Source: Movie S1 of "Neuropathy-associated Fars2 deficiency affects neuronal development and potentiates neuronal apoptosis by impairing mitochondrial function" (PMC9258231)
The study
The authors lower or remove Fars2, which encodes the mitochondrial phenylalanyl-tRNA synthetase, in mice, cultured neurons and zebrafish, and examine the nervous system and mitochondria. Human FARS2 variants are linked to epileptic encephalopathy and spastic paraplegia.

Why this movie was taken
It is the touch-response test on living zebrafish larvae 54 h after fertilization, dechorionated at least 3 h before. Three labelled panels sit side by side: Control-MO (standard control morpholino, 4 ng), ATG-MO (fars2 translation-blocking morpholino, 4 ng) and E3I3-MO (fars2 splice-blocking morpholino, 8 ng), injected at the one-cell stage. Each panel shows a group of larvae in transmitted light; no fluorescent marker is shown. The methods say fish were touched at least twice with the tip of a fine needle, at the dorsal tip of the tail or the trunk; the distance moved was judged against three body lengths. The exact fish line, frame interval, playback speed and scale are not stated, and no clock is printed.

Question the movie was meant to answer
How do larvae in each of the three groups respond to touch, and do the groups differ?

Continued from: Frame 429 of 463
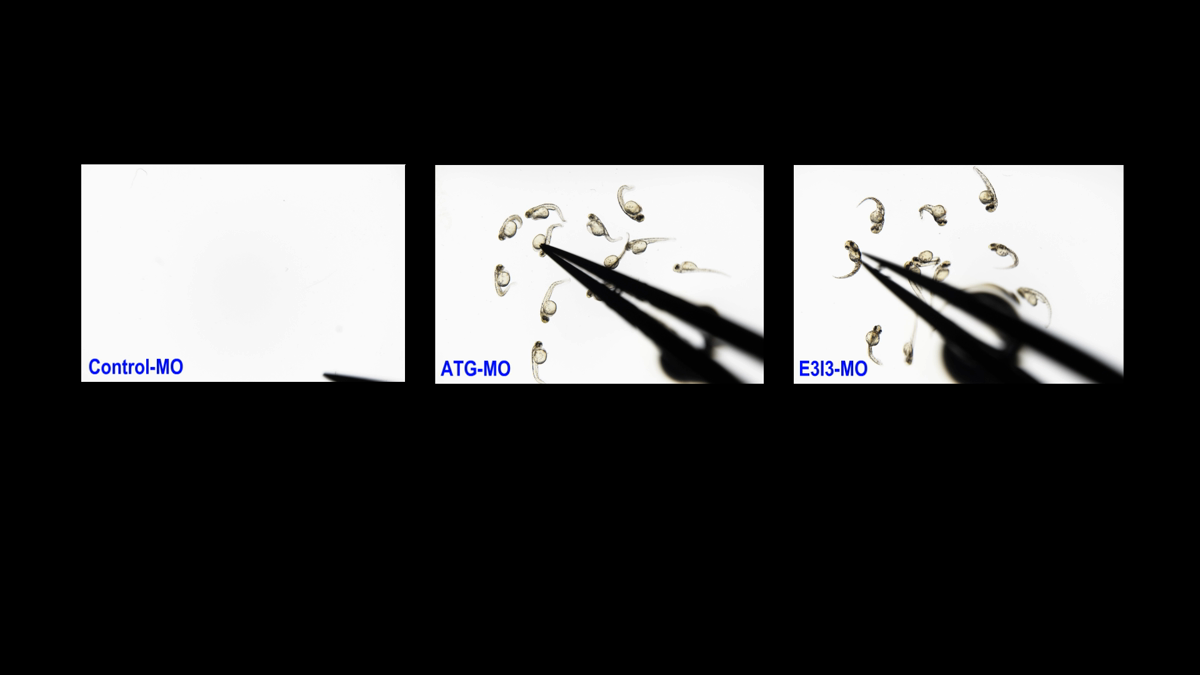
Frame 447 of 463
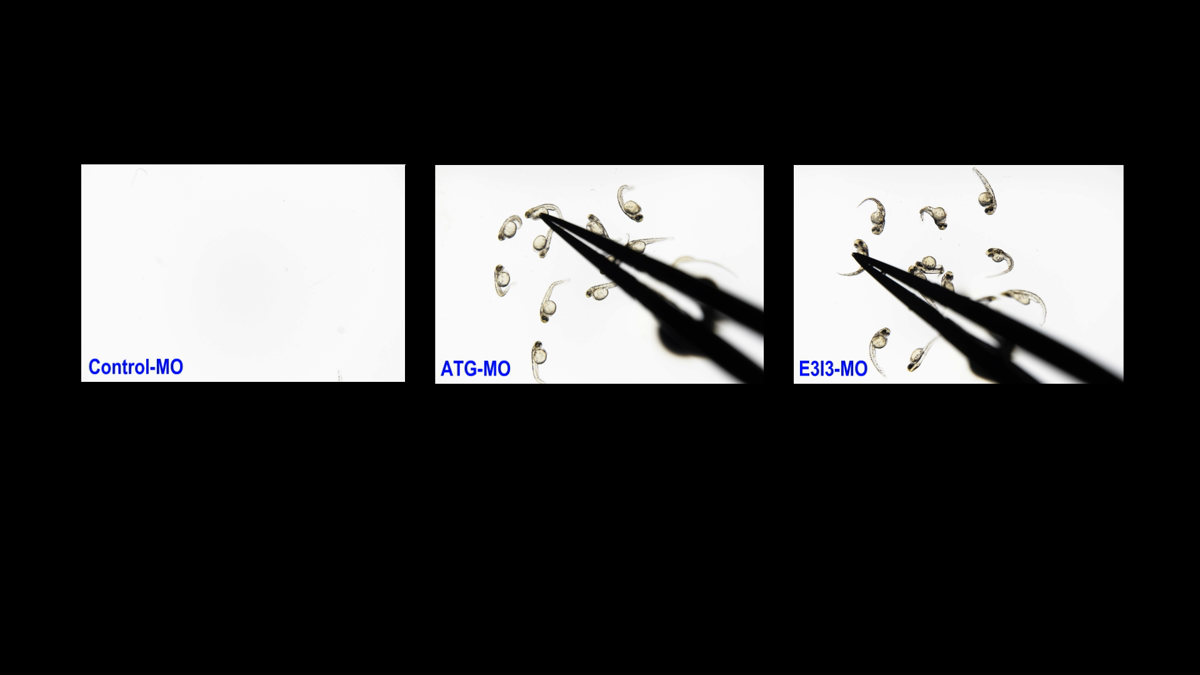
The touch circuits produce no clear new escape here, and the contrast in what remains is the main result. The control field holds no whole larva, although the tail tip of the last fish now rests at its edge, so that swim stopped after roughly one to two body lengths. Both morphant groups still lie where they were probed.

The ATG-MO larva under the tip holds its place through further contact and stays put when released, so its sudden tail extension was not the start of swimming. The needle then reaches a neighbour's yolk and trunk, which keeps its curved tail so far.

The E3I3-MO larva touched on the trunk stays curved and then pivots slightly at the tip, which pushing could explain. The pair that had just moved turns slightly and settles without travelling.

An ATG-MO larva near the shaft seems to stretch and pale, but the water surface curving around the needle probably distorts its image. E3I3-MO fish beside the shaft look stretched in the same way.

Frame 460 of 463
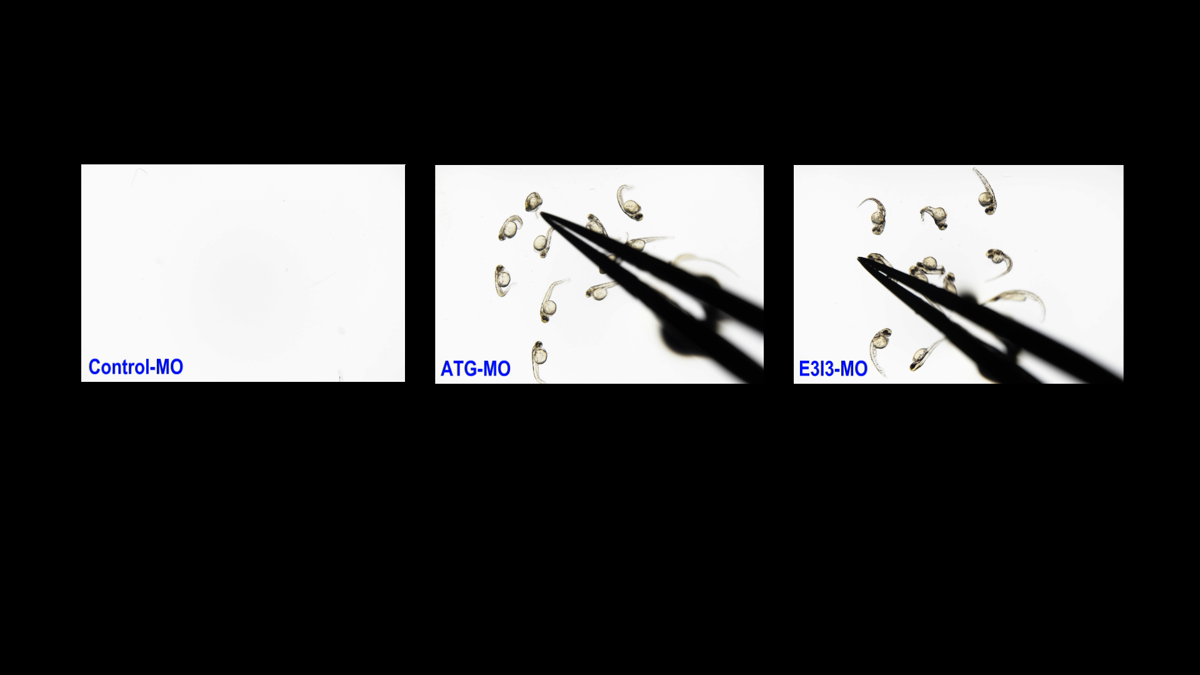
Touch draws one more brief contraction from each morphant group, and neither becomes an escape. The ATG-MO larva stays put through contact on its yolk and trunk, then abruptly folds its tail and comes clear of the needle. It turns further while staying compact, ending well within a body length. The tip hardly moves, so this is probably the fish's own bend: touch reaches its muscle, but no sustained tail beating follows.

The E3I3-MO larva also holds still under the tip, then swings round so that its tail no longer projects and its body lies partly beneath the needle. The abrupt turn suggests a late response, though the needle shifts slightly and could have rotated it.

An E3I3-MO larva beside the shaft appears to straighten and then curve again as the instrument moves, which fits optical distortion rather than contraction.

The control field still holds only the resting tail tip at its edge. The contrast fits reduced propulsion after fars2 knockdown, but cannot assign the defect to neurons, muscle or body shape.

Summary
Touch on a two-day zebrafish larva normally excites sensory neurons, which recruit hindbrain and spinal circuits to bend the body and then beat the tail. No clock is printed and the picture changes only about every six frames, so times are frame numbers and single tail beats are not resolved. Control larvae ran this whole sequence. The touched cluster scattered by frame 61, others left after contact through about frame 249, and one fish circled the field at roughly two body lengths per image step at frames 329–367 without visible contact. Some control bouts were short: the last control beat its tail under the needle at frame 422, then stopped with its tail tip at the edge of view.

ATG-MO and E3I3-MO larvae, many with curved tails, often held still under prolonged contact. When they responded, they coiled, folded or turned abruptly and stopped, usually within about a body length (ATG-MO: frames 23, 157, 181, 203, 311, 460; E3I3-MO: frames 209, 240, 308, 422). Touch therefore still reached muscle in some morphants, but sustained propulsion did not follow. Loss of mitochondrial translation, and so of ATP, could explain this; FARS2 silencing lowered respiration and ATP in human endothelial cells [PMC8440837], but the movie measures neither.

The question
The groups differ. Each panel starts with twelve larvae. All twelve controls left their places, and by the end only one tail tip is in view, whereas no larva left the field in either morphant group although most were probed. Frames 61, 166 and 249 show control escapes. Frames 157, 212, 311 and 422 show morphant bouts that stop short. Frames 255 and 460 contrast a nearly empty control field with morphants still in place.

The movie clearly answers whether escape differs, but only partly describes the responses. Contact was uneven, some shifts could be pushes, the needle distorts fish near its shaft, and fish leaving view prevent full distance measurements. It cannot reliably rank the two morphants or locate the defect. Delayed growth and curved trunks, reported after fars2 ATG-MO and E3I3-MO injection [PMC8440837], could contribute.

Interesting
First, some morphants coil or turn fast yet do not swim (ATG-MO, frames 23 and 157; E3I3-MO, frame 212). Initiation may survive while rhythmic beating fails. I am moderately confident of the pattern, but not of its cause, because beats between images are unseen. High-speed tail tracking, motor-nerve recordings and direct muscle stimulation would separate circuit from muscle failure; fars2 mRNA rescue would test specificity.

Second, responses often came only after prolonged contact, including in controls (frames 157, 231). Delay alone therefore does not mark knockdown; gentle or static pressure may be a poor stimulus. Confidence is moderate for the delay, low for the explanation. Calibrated water jets or force probes with latency measurements would test it.

Third, straight-tailed ATG-MO larvae that were clearly probed also moved without travelling (frames 69–125 and 289–311), so curvature does not fully explain poor travel. Confidence is moderate, because only two such fish were seen. Comparing swimming with axis angle across matched fish, including straight morphants and curved larvae with normal fars2, would test it.

